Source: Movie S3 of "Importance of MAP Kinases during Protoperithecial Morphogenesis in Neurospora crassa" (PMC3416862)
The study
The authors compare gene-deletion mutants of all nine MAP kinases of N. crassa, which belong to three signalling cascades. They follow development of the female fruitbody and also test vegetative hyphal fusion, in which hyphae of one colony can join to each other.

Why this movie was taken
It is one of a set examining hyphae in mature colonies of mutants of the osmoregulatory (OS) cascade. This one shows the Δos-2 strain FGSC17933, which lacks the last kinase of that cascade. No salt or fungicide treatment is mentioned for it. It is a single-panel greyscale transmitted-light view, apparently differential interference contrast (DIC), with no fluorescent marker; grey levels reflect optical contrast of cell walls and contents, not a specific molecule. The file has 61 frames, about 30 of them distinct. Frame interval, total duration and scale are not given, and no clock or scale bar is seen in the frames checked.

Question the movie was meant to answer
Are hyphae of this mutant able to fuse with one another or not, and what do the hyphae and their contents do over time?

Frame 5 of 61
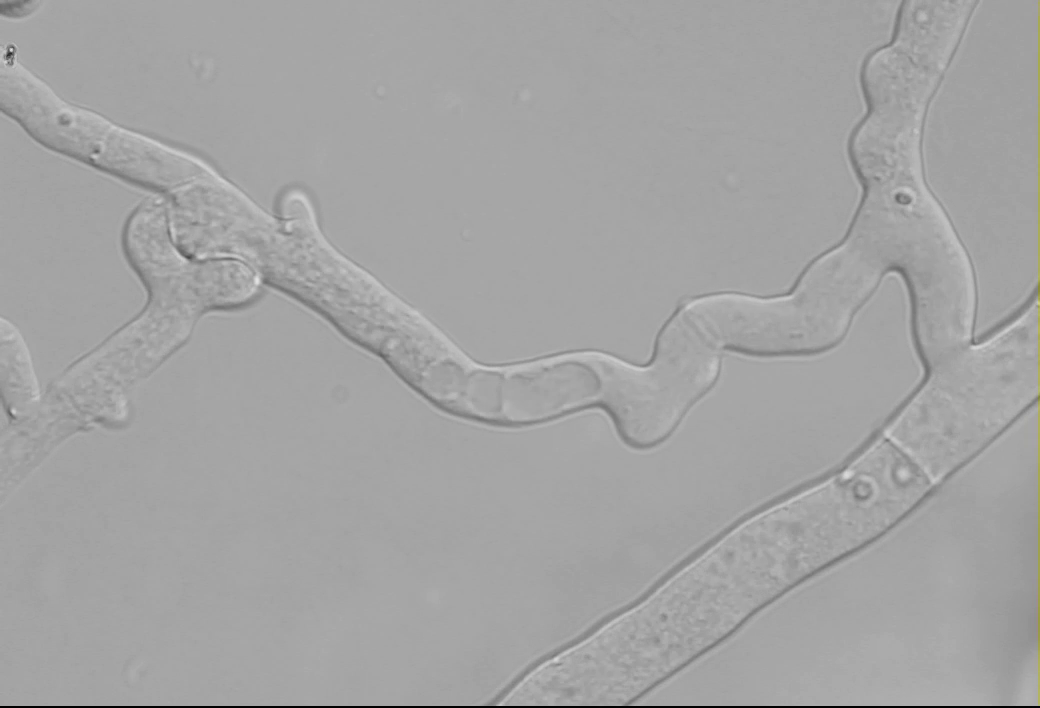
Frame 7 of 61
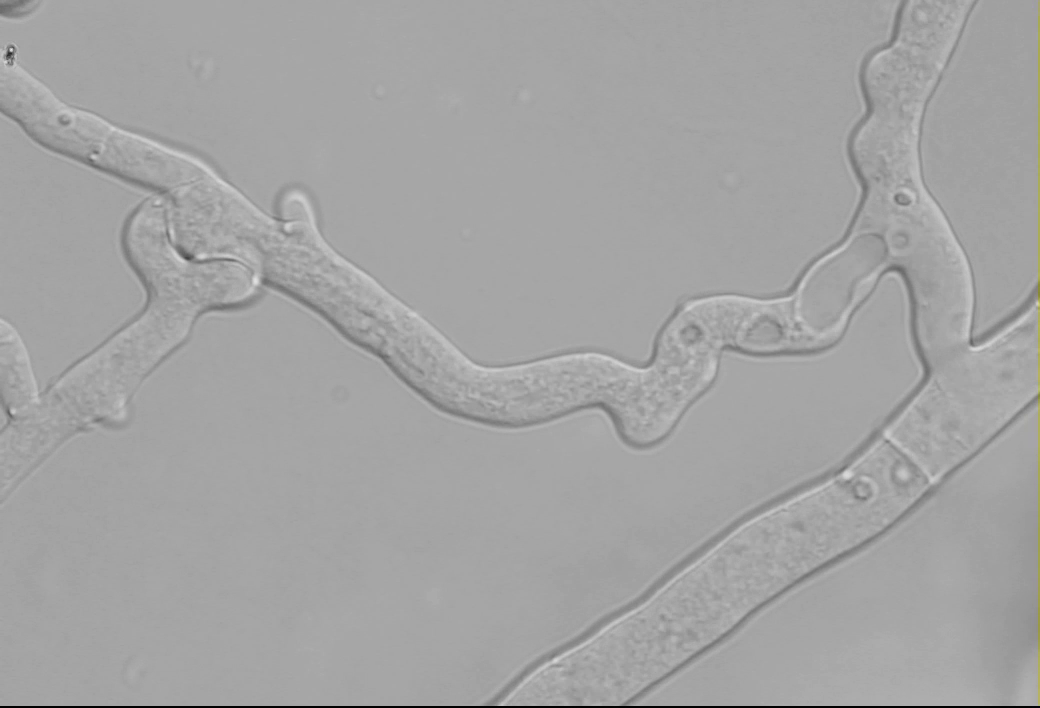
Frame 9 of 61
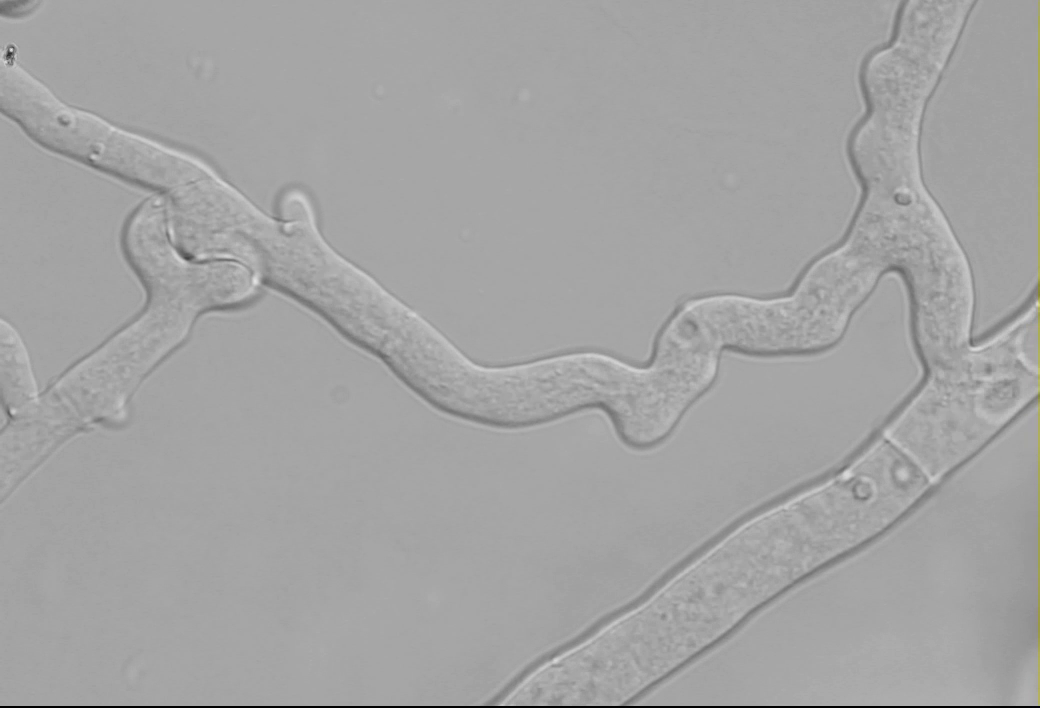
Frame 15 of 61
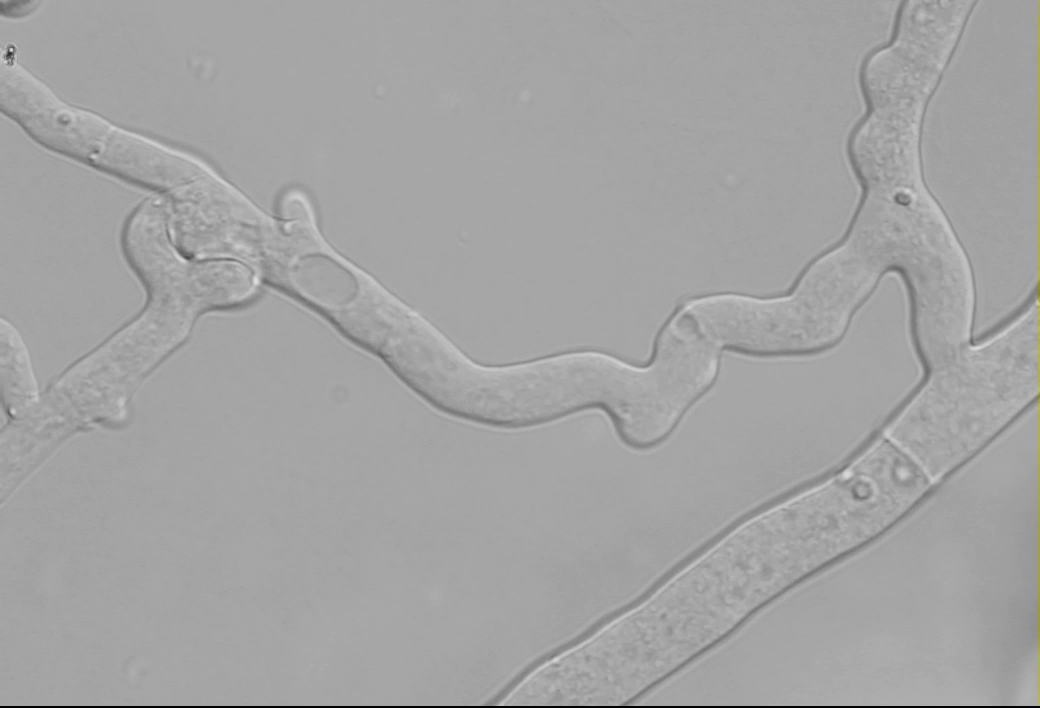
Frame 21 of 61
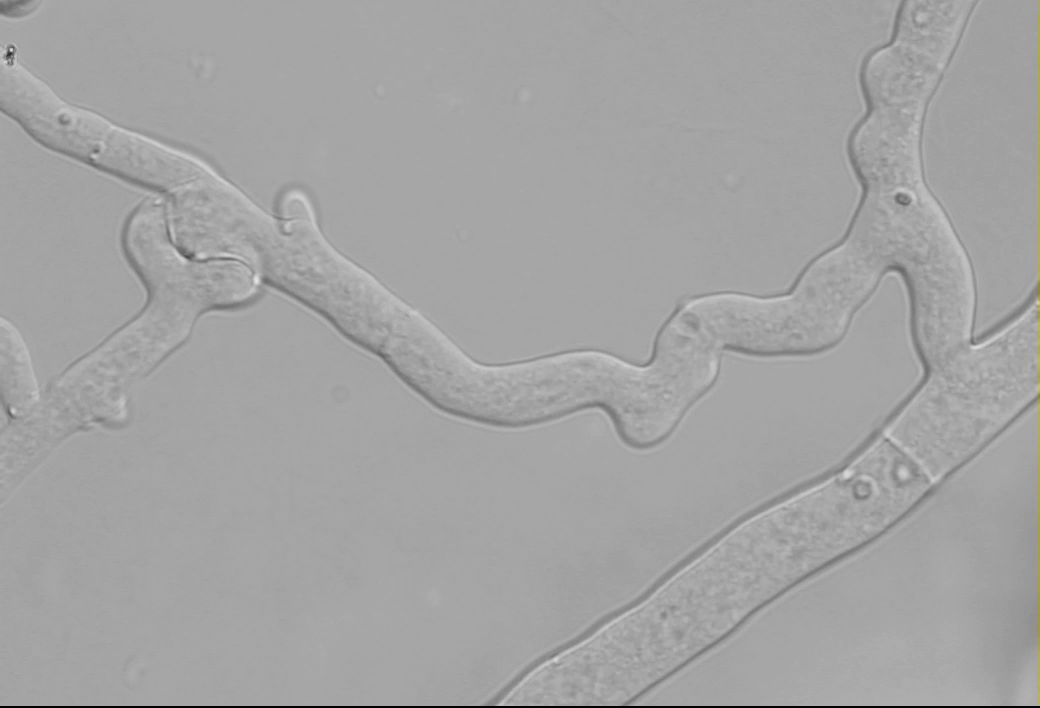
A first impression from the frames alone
Each train has a fixed order: clear cytoplasm, then large vacuoles, then packed granules. The winding hypha and arm lose most visible granules before the vacuoles arrive (frames 4-7), and dense granules follow behind (frames 7-9). The second train repeats the order: fork and winding hypha turn smooth by frames 14-15, the arm is clear ahead of the vacuole cluster at frame 17, and granules fill it by frame 19. The notes record vacuole-rich and granule-rich stretches but do not explain the clear leading zone. One guess is that a large vacuole lodged at a narrow fusion pore acts as a leaky valve: cytosol passes, granules are held back, then the vacuole squeezes through and releases the packed granules. At frame 4 a large vacuole does sit in a lobe of the fork against the contact. A source hypha whose contents were already layered would give the same order. The clearing near frame 55 without a vacuole train shows that clear cytoplasm alone does not predict a pulse.

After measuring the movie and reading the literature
Fungal contents flow past in ordered layers
In one movie of a Neurospora colony, two of two surges passed through a hyphal fusion with smooth cytoplasm first, large vacuoles next and granular cytoplasm last, and because smooth cytoplasm was already present before the junction, a vacuole blocking that junction probably did not cause the order.

Hyphae of a Neurospora colony share contents by bulk flow. In this Δos-2 movie two surges enter along a stalk, cross a forked contact, run down a winding hypha and leave through an arm into a trunk. The first reader saw a fixed order in each: clear cytoplasm, large vacuoles, packed granules. The guess was that a vacuole lodged at the fusion pore strained out the granules.

The guess could not be tested directly: pore width, flow rate and marked organelles are not available. The order itself is there in two of two surges, in one movie of 30 distinct frames. Texture fell to 0.53-0.68 of baseline ahead of the vacuoles and recovered behind them, and the pattern moved along the path into the trunk. Three of three neighbouring hyphae showed no matching dip, and walls and background stayed steady, so focus does not explain it. Clear stretches occur in eight distinct frames; seven belong to the surges and one, at frame 55, has no vacuoles.

'Packed' holds for only one of two. Behind the first surge, texture reached about 1.5 times baseline in stretches without vacuoles. Behind the second, the apparent excess overlaps vacuole outlines or a stationary body at a septum. Some vacuoles of the first surge travel among granules.

The valve at the contact is not supported. It predicts packed granules in the stalk while the hypha beyond is clear. The stalk was itself clear before the vacuoles in two of two surges, in frames 1 and 13, with no large vacuole visible at the contact in frame 13. In frame 13 the smoothness reached beyond the stalk's septum to the edge of the visible hypha. Against this, frame 3 on its own does look like a valve, frame 1 was not flagged clear at the far upstream end, and a single optical plane could miss a vacuole.

The simplest account is layering that arose upstream and was carried through; how it arose is unseen. A blocked pore out of view remains possible, but the weak excess behind the second surge lowers it.

S1, S2 and S4 show no comparable surge, so they do not test the rule; the area measure would also miss a small event, since it barely registers the second surge here. No wild-type movie is available. The source paper reports streaming through fusions but not this order in the text and Figures S3 and S4 examined. Fast transport of organelles through open pores is known. What remains new is a modest description of the order.

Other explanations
1. Hold-up of granules at an off-screen pore (septal or another fusion), then release: about 24%. For: clear zones in 2 of 2 trains and only 1 clear patch without a train; granule excess in train 1. Against: excess not shown in train 2; no such pore seen. Untested.
2. Sorting by the flow itself, or differently filled upstream branches feeding in turn: about 7%. Untested; no marker, too few frames.
3. Leaky vacuole valve at the contact in view (the first reader's guess): about 6%. For: f3. Against: clear stalk before the vacuoles in 2 of 2 trains, no vacuole visible at the contact at f13. The pore was not resolved, so its width was not tested.
4. Focus, drift or compression artefact: about 1%. Against: 3 of 3 neighbouring hyphae, walls and background stable.
What set off the surges is a separate, untested question; both lie in the first third of the movie, so handling of the sample is possible but speculative.

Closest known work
Nearest opened: PMC2694278, a commentary on streaming in N. crassa at up to 60 µm/s, with septal pores kept clear so cytoplasm and large organelles pass. Same: bulk transport of large organelles. Left as new: the clear, vacuolar, granular order in two surges through a fusion.
PMC3416862 (source, passages opened): same movie; streaming through fusions only.
PMC2690989 (passages opened): streaming through a septal pore in Sordaria; no order in the passages returned.
PMC5745230 (passages opened): review of rapid organelle flow between N. crassa cells (citing Abadeh and Lew 2013) and of Woronin bodies flushed into pores; not vacuoles acting as filters.
PMC2794216 (bulk flow of nuclei): not in the open collection, not read.
PMC10732065 (abstract only, a check, not opened): starvation fills N. crassa cytoplasm with vacuoles, a possible source.
The search covers titles and abstracts of open papers, so absence of the order in print is not shown.

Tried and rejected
On rechecking, 'packed granules behind both trains' was dropped: in train 2 the dense runs overlap vacuole outlines or a small stationary body at the septum. A texture measure without registration gave false dense and clear areas from drift in S1, S2 and late S3; replaced by registration and a rolling median. With that rolling median, train 2 in S3 itself is weak (0.7-0.8% smooth area at f15-f17), so the measure would miss a small event in S1 or S2. Focus as cause: rejected. Texture spikes in S2 frames 30-35: viewed, no vacuole train. Not attempted: granule counts, and speed in µm/s (no scale or clock in S3).

